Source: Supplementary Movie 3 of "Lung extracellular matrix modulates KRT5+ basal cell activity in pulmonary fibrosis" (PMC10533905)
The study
The authors take human KRT5+ airway basal cells from bronchial brushings of healthy volunteers and patients with idiopathic pulmonary fibrosis (IPF), place them on different matrices and track them by time-lapse microscopy.

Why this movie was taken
It shows basal cells on a three-dimensional "fibrotic" matrix. Lung fibroblasts from IPF patients were grown for 21 days to lay down matrix, then removed by decellularisation; basal cells were added and given 2 h to adhere. Red should be CellTracker Deep Red, a dye loaded into the basal cells before seeding; grey is transmitted light, showing matrix and cells. Single panel, widefield, 10x objective; the methods describe projections of five planes 7 µm apart. Frames are 5 min apart, with a printed clock from 0 to 720 min. Scale bar 100 µm. Whether these basal cells came from a healthy or an IPF donor is not stated.

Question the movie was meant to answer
How do individual basal cells behave on this matrix over 12 h, in shape and in position, and do all cells behave alike?

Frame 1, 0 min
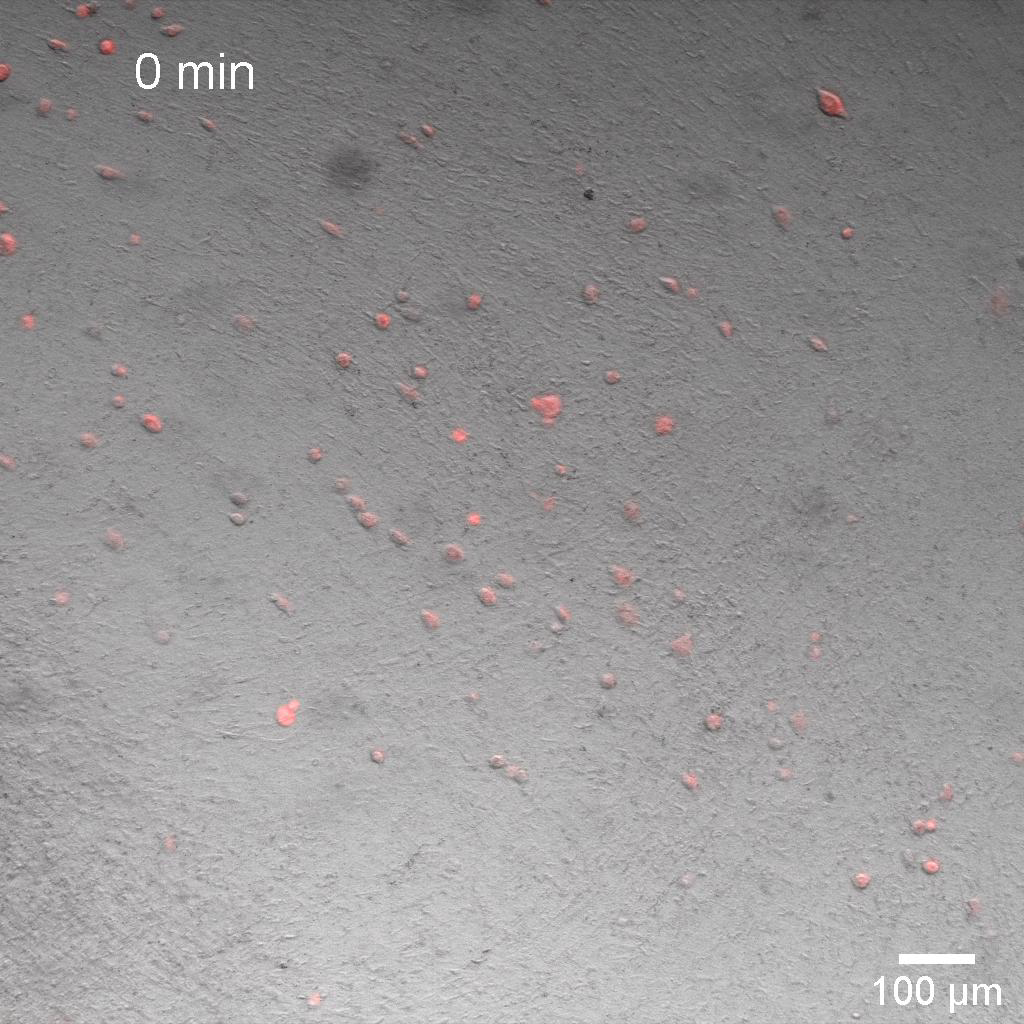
Airway basal cells are the KRT5+ stem cells of the bronchial epithelium. They normally sit on a basement membrane, held by integrins and hemidesmosomes, and after injury they loosen these contacts, spread and crawl to close the gap. In IPF, KRT5+ cells also appear in the distal lung, where they meet interstitial matrix rich in collagen and fibronectin. Here that matrix is what IPF fibroblasts left after decellularisation, so the basal cells are the only intended living cells, and the movie tests what the scaffold alone makes them do.

At this point, 2 h or slightly more after seeding, the cells have attached but most have barely spread: they are compact, roughly 15–20 µm across, and mostly single or in small groups. A minority are already elongated, mainly in the upper part of the field, and several lie along the local grain of the matrix, which hints at contact guidance. A few larger, brighter bodies may be clumps or unusually large cells. CellTracker marks the seeded cells and says nothing about KRT5 level; its uneven brightness probably reflects loading, cell thickness and focal depth. One frame cannot show who is motile, but the cells already differ in shape before tracking starts.

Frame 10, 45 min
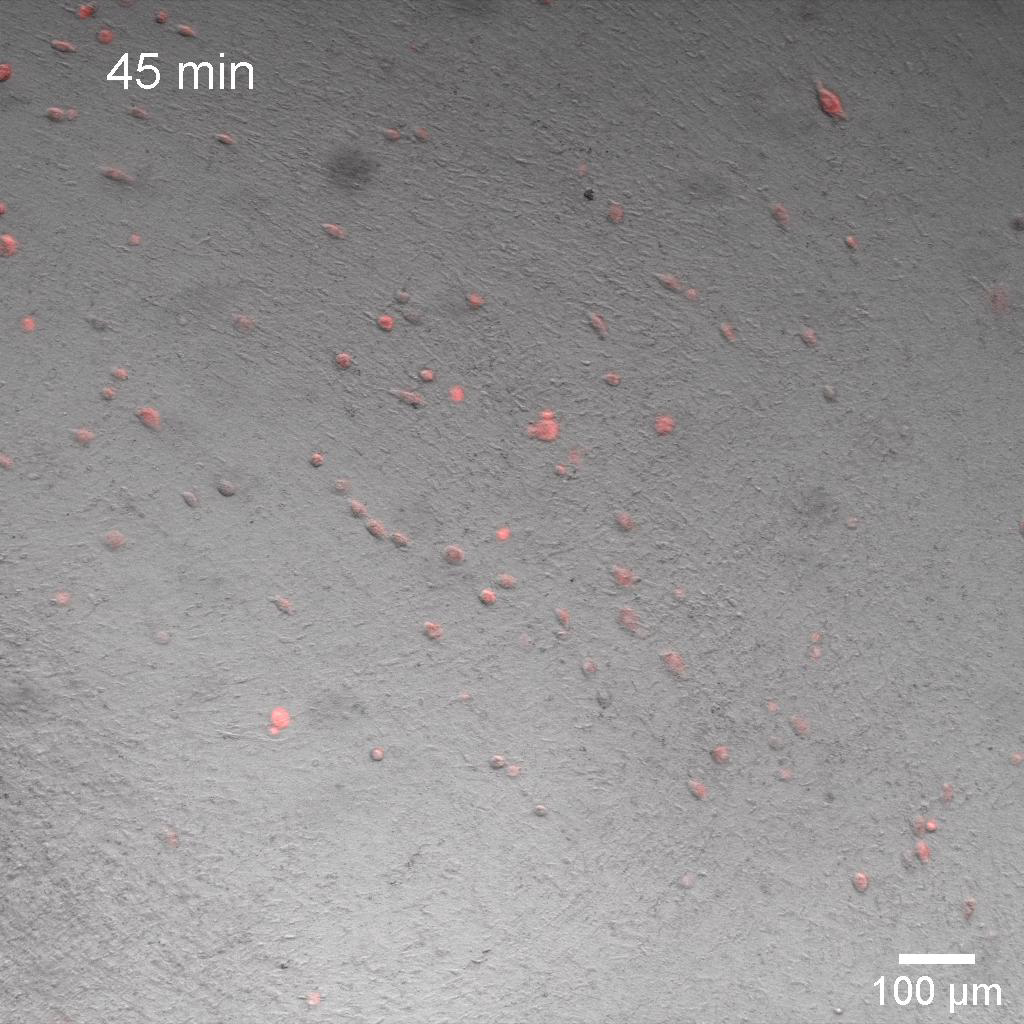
The basal cells have begun to polarise and crawl, but only some of them. One cell leaves a group of three in the lower half of the field and advances steadily for about 50 µm (roughly 1 µm/min), while several others shift 30–40 µm in differing directions, so flow or stage drift cannot explain it. Many neighbours stay within a cell diameter of where they started, so attachment alone does not set motility.

Some cells lengthen into spindles, and one near the upper left moves along its own long axis, as expected if integrin adhesions follow the matrix grain; that mechanism is inferred. In the diagonal chain, one cell closes the gap to the next.

Not all displacement is crawling: one bright, round cell shifts about 30 µm within 10 min, then stops, suggesting weak adhesion. The two lobed bright bodies keep reorienting their lobes, probably as loosely held, tumbling clumps, although blebbing is possible.

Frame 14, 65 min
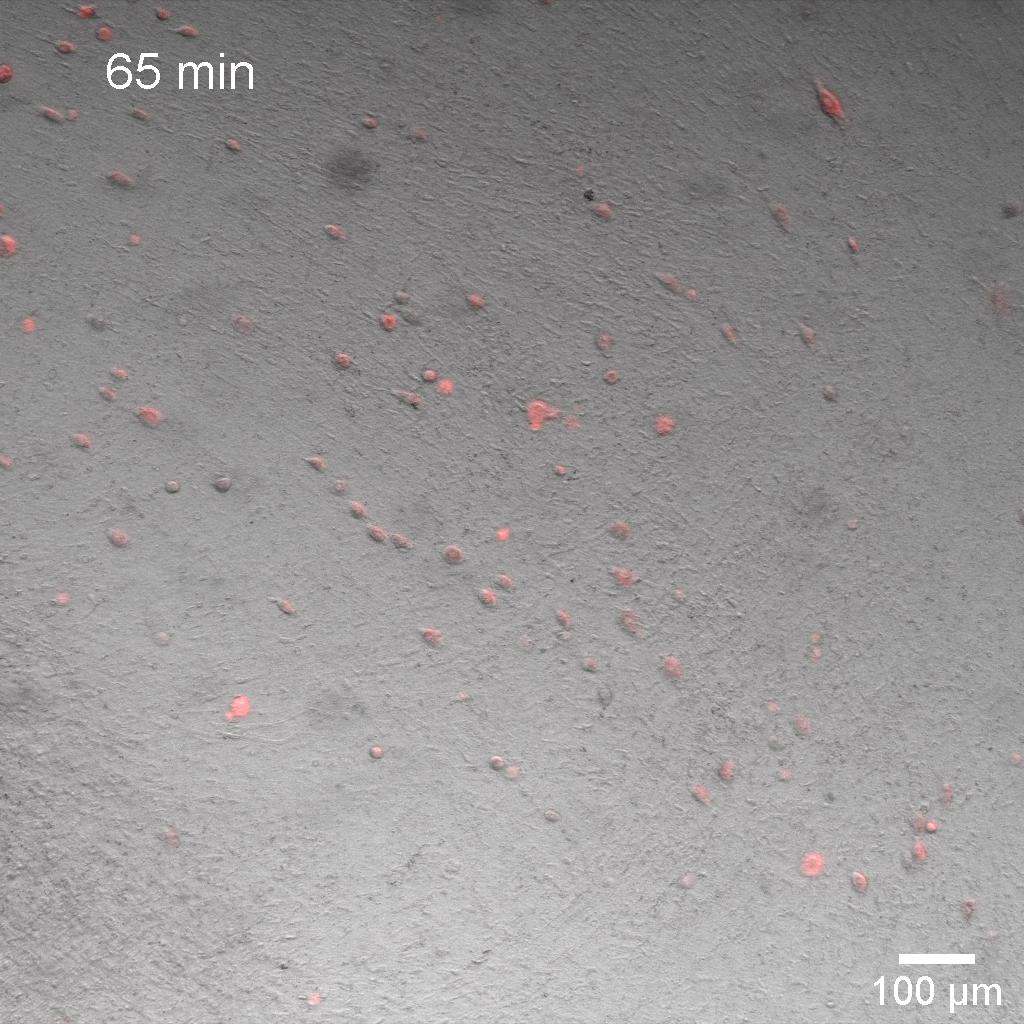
The basal cells keep crawling individually, and their shapes prove reversible. In a pair near the top, one cell advances about 34 µm over the 20 min while its partner barely moves, so contact with a neighbour or shared local matrix does not synchronise them. Some spindles near the upper left shorten while nearby compact cells lengthen, consistent with cycles of protrusion and retraction. Elongation alone does not mean travel: the large spindle at upper right holds its position and axis.

A bright, round body about 30 µm wide enters from the lower edge and covers 50–80 µm per 5 min, roughly ten times crawling speed, while neighbouring cells stay put. It is probably a loosely held clump or rounded cell, rolling or drifting over the matrix.

The central lobed body extends and withdraws arms without travelling far, which now favours active protrusion over the simple tumbling I suggested. The other lobed body moves about 55 µm in bursts, so its adhesion still looks weak.

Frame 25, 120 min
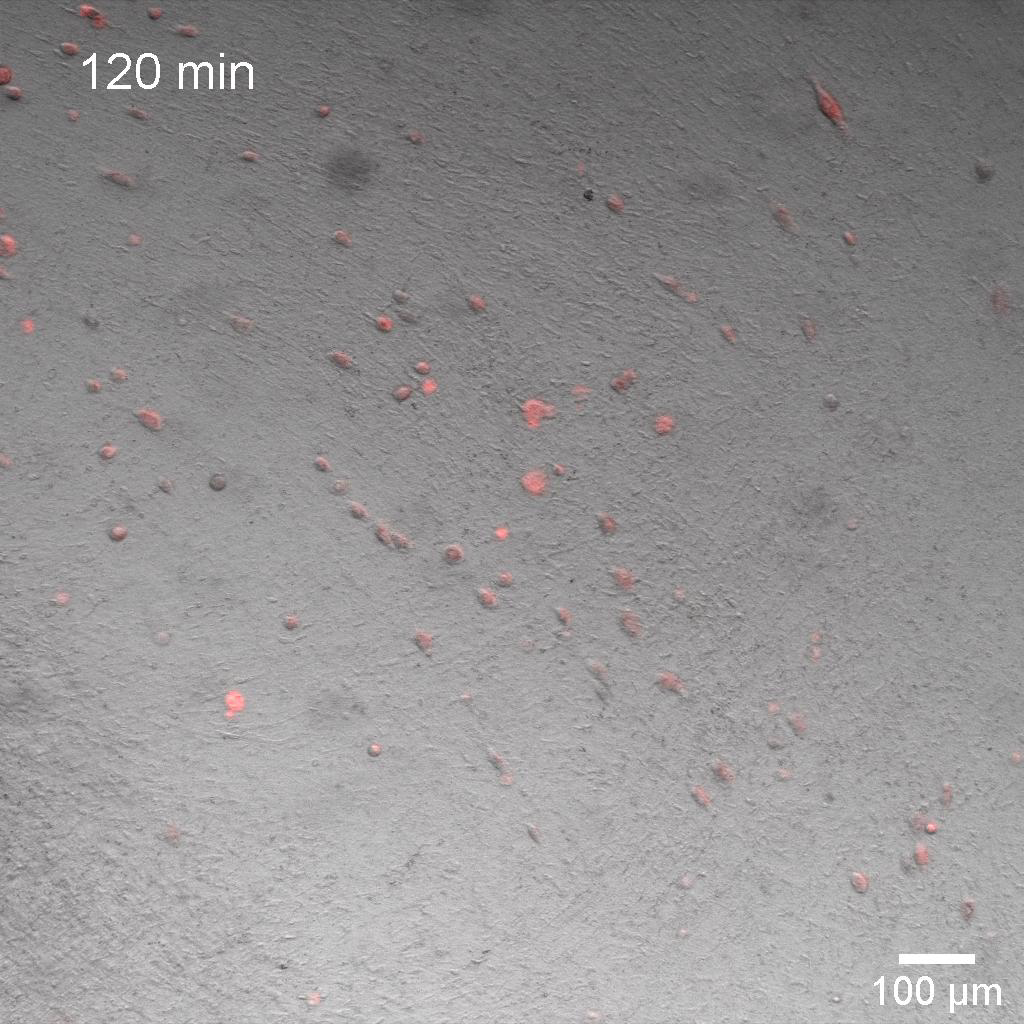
The basal cells keep sorting into crawlers and residents, now two hours into tracking. One cell travels about 50 µm to meet its neighbour right of the central lobed body, forming a doublet; a lower cell lengthens into a spindle and shifts about 30 µm. Most of the diagonal chain and the lower-right group barely move. The large upper-right spindle extends its tapered ends without travelling, so protrusion on this matrix need not pull the cell body forward.

Left of the central lobed body, a spindle draws itself into a smooth, rounded cell between 95 and 110 min and stays round to 120 min. Retraction or mitotic rounding would both fit.

The large round body covers about 620 µm toward the upper left, at 10–20 µm/min while moving. It nearly stalls for 10 min beside attached cells, then resumes the same course. Rolling with transient adhesion still fits, but such persistence leaves local flow, or propulsion by a carried-over ciliated or other fast cell, as untested guesses. A field-wide current looks unlikely, because the lower-left lobed body only wobbles and reshapes; it now seems tethered, not simply weakly attached as I suggested.

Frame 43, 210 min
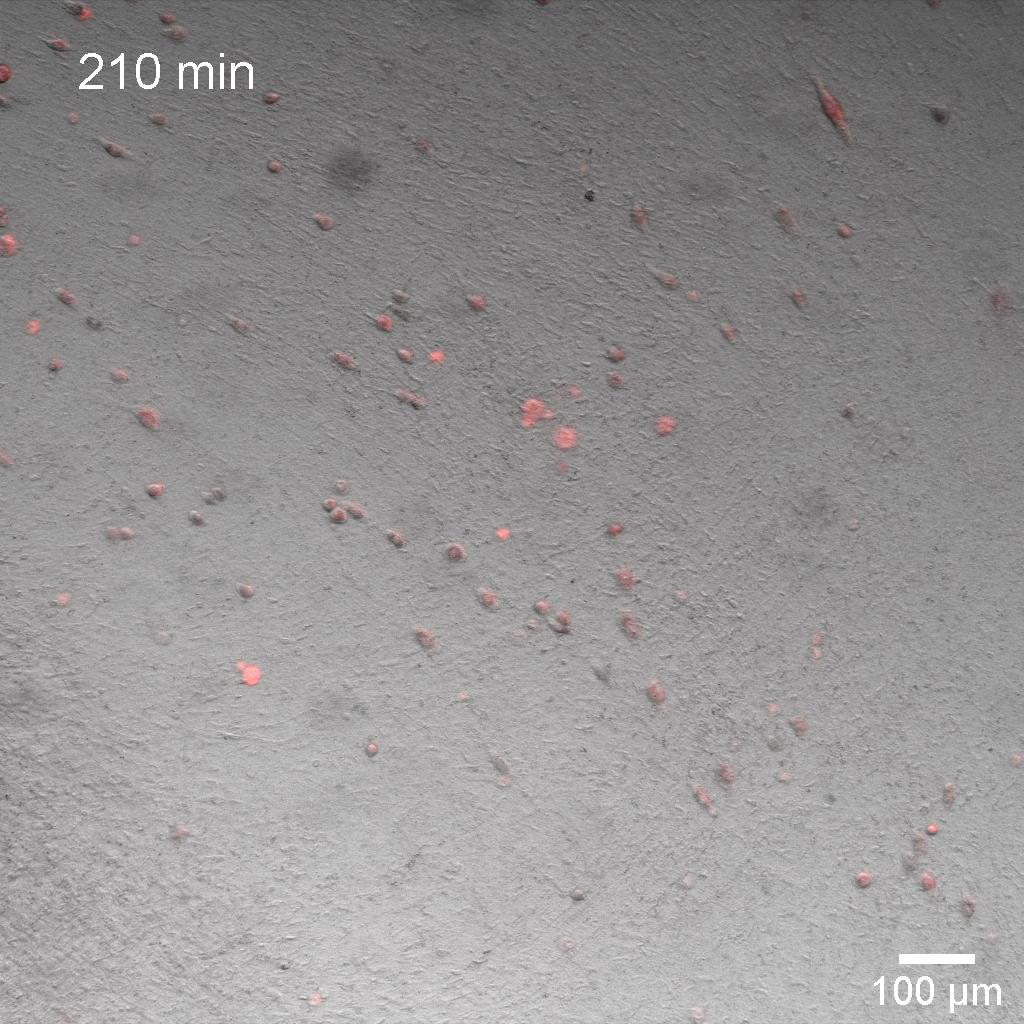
Three basal cells probably divide within 20 min of each other, so cells on this matrix proliferate as well as crawl. At the left, left of the central lobed body and left of the diagonal chain, a smooth, rounded cell each becomes two touching bodies, at about 135, 140 and 150 min, with no second cell seen arriving. This fits mitotic rounding and cytokinesis, though chromosomes are unlabelled. All three sister pairs still touch at 210 min. Right of centre, another cell has stayed round since about 135 min and may follow.

The crawlers also begin to meet. The diagonal chain collapses at its upper end: its top cell moves down and another comes up about 60 µm. By about 180–195 min they form a tight cluster with a resident cell that persists at 210 min. Below, one cell crawls about 75–80 µm to join another group, while a second approaches it, leaving its stationary partner. Cadherin adhesion, shared matrix tracks or attraction could explain this; no marker separates them. The doublet right of the central lobed body separates.

The fast round body touches that lobed body by 135 min, then shifts only tens of micrometres, so travel has given way to capture or local tethering. The lower-left lobed body slips about 40 µm between 150 and 165 min, so its tether is less firm than I suggested.

A dim, rounded body at upper right moves about 90 µm at crawling speed: perhaps a poorly labelled basal cell, or a residual fibroblast.

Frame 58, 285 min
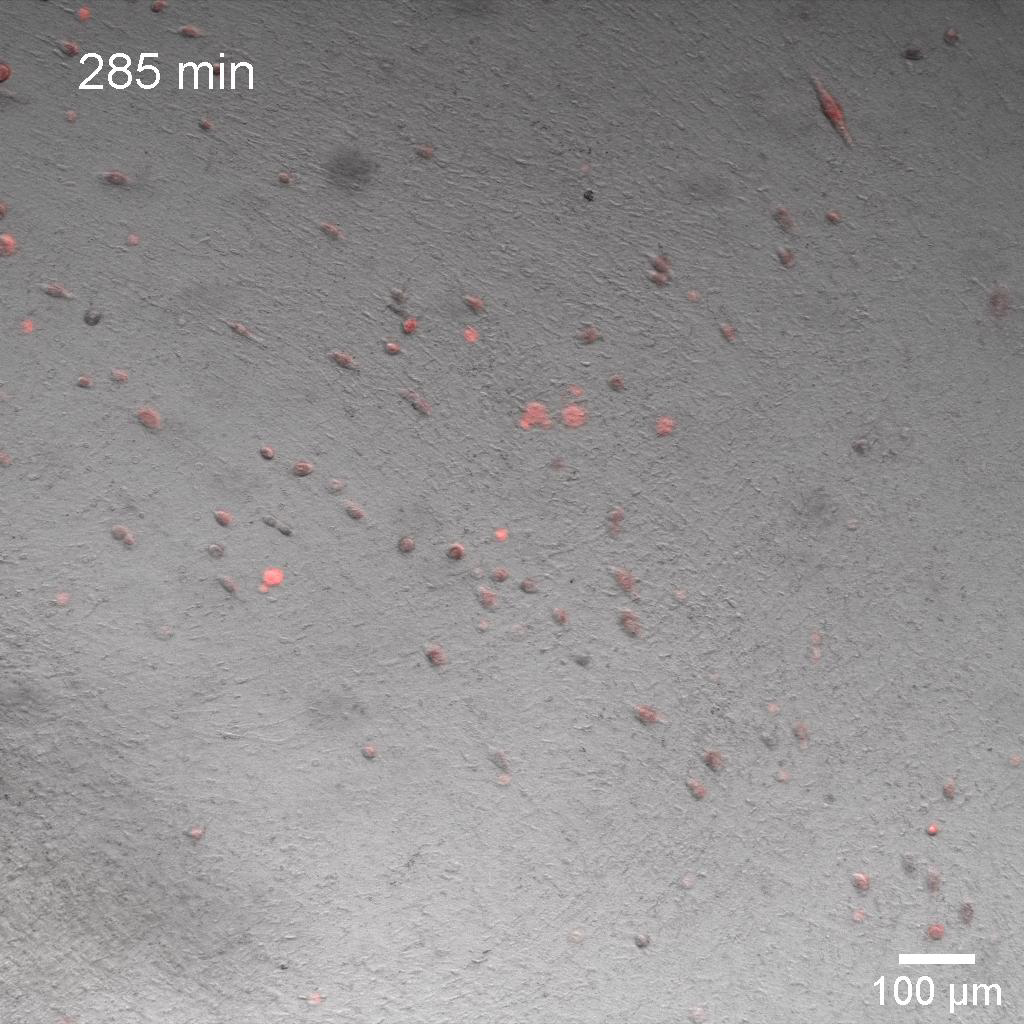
Most contacts between the crawling basal cells prove transient, while sister cells stay together. I said some contacts hold, but the tight cluster on the diagonal chain is still compact at 220 min, loosens by 235 min, and then sends two cells up the diagonal, about 80–110 µm from the group by 285 min. A group below and to its right also gathers, then strings out into a line by 260 min. Cadherin junctions may stay too immature to resist crawling, or contact may trigger repulsion; neither is measured here.

The weakly labelled pair that probably arose by division at about 150 min travels about 90 µm together, still joined. The other two sister pairs also remain in contact. The long-rounded cell right of centre gives rise to two bodies by about 225 min, probably a fourth division. At the left, an almost unlabelled cell rounds up from about 260 min and stays round at 285 min. Elsewhere, near the top, one cell crawls about 70 µm to pair with a spindle.

The lower-left lobed body advances about 130 µm, including 55 µm in the first 10 min, while its small lobe keeps changing side. This revives rolling on weak adhesions and argues against a fixed tether. The large upper-right spindle remains resident.

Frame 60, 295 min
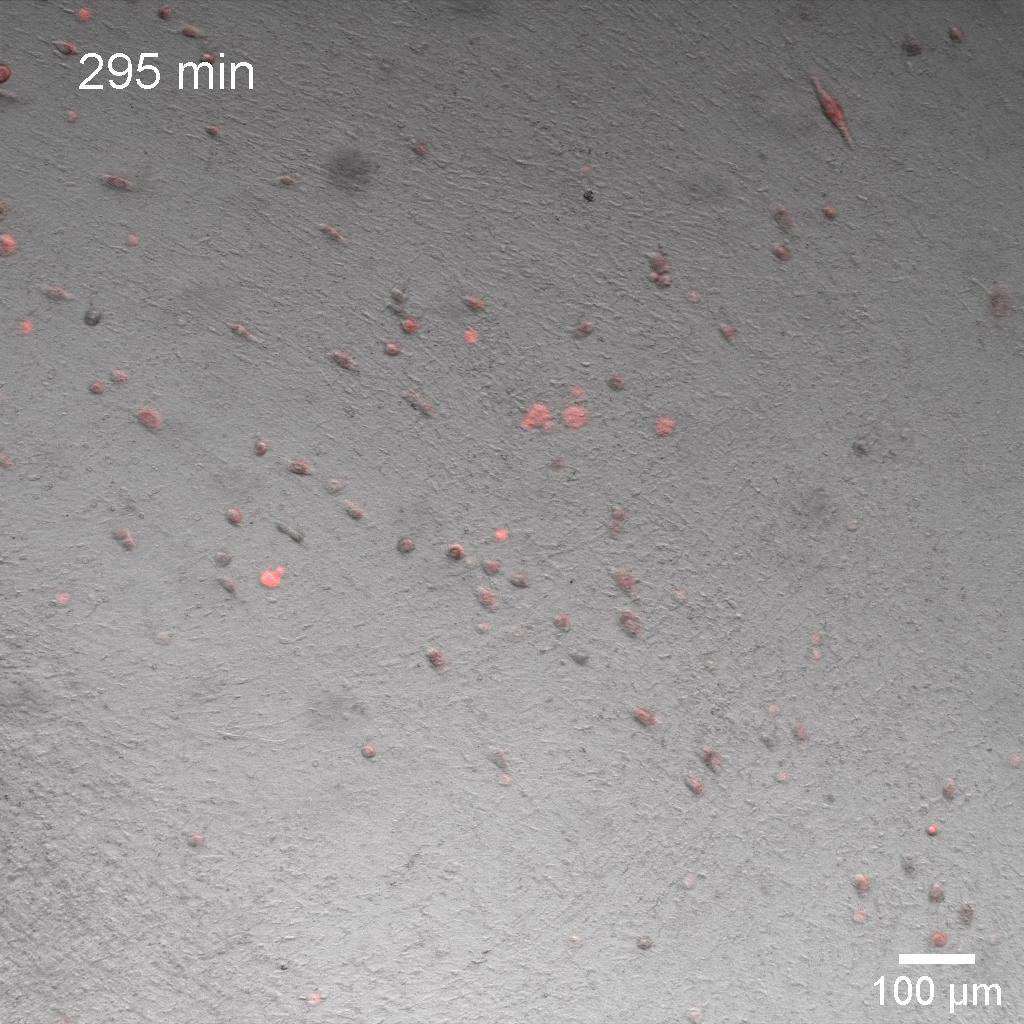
The motile basal cells continue to crawl singly at about 1.5–2 µm/min, beside neighbours that stay put, so this 10 min step extends the crawler/resident pattern. Around the lower part of the diagonal chain, two neighbouring cells each move about 15 µm up toward a resident that does not move, while a cell farther up crawls a similar distance in a different direction. Their opposed paths argue against drift and for cell-autonomous polarity, perhaps along a shared matrix grain that leaves the direction of travel open. The weakly labelled sister pair advances about 20 µm along its joint axis, so tightly apposed that it now looks like one rod; the sisters still move as a unit more than two hours after their division.

The lower-left lobed body stays in place while its small lobe shifts from its lower-left side, over the top, to its upper right. This weakens rolling for this interval, since rolling should move the body; pivoting on a local anchor, or a small cell circling a larger one, fits better.

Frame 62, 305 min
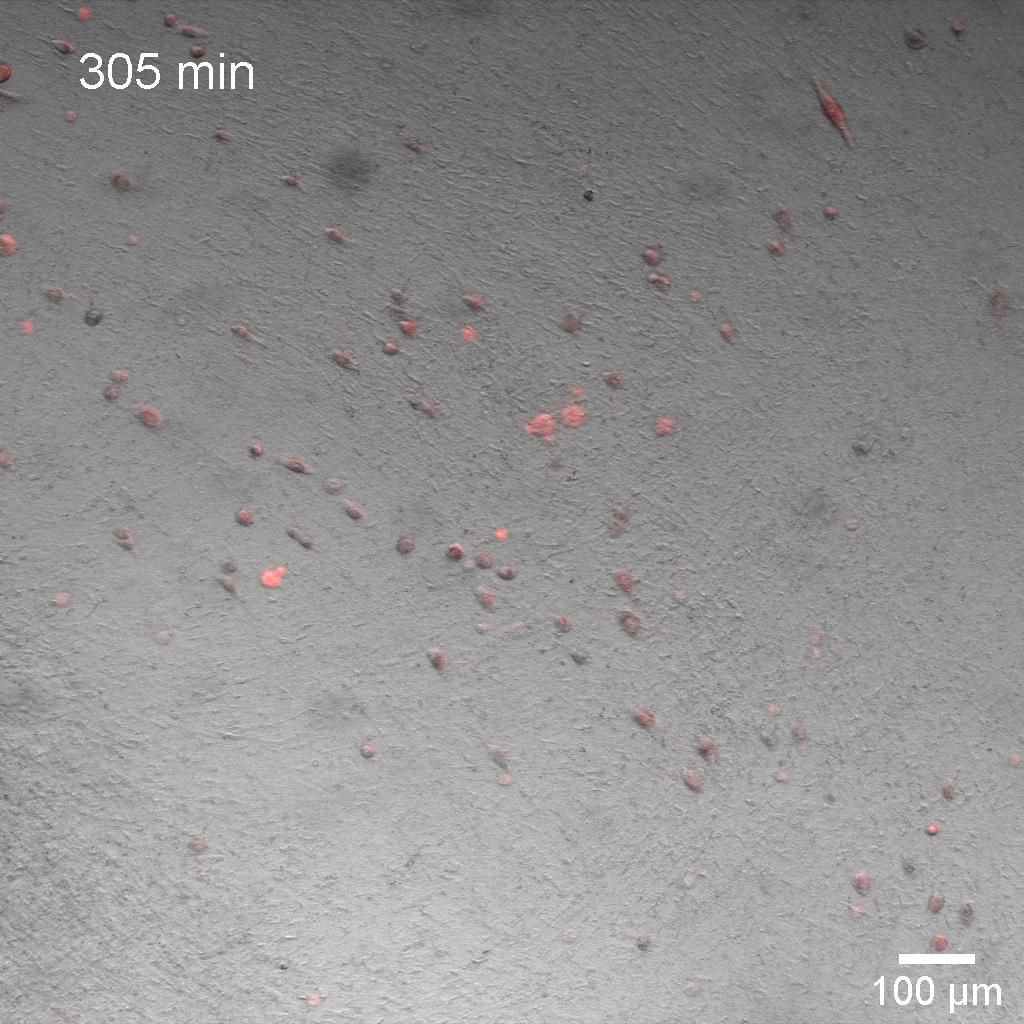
The motile basal cells keep crawling at about 1.5–2 µm/min, and contacts form and break within the same 10 min. At the left, one cell moves about 20 µm to come alongside a nearly stationary neighbour. In the upper right-centre, the top cell of a touching pair pulls about 14 µm away while its partner stays. The two cells below the diagonal chain continue another 12–19 µm toward their resident, so their polarity has held for at least 20 min. A shared matrix track or attraction to that resident would both fit.

Shape changes run both ways: an upper-left spindle rounds up with little travel, while a cell on the chain lengthens almost in place, consistent with local protrusion and retraction. The weakly labelled sister pair advances about 14 µm along its axis and shows its waist again, so the two cells keep a common heading without merging.

The lower-left lobed body holds its position and lobe orientation, so its pivoting is intermittent. The central one remodels its lobes and shifts about 12 µm.

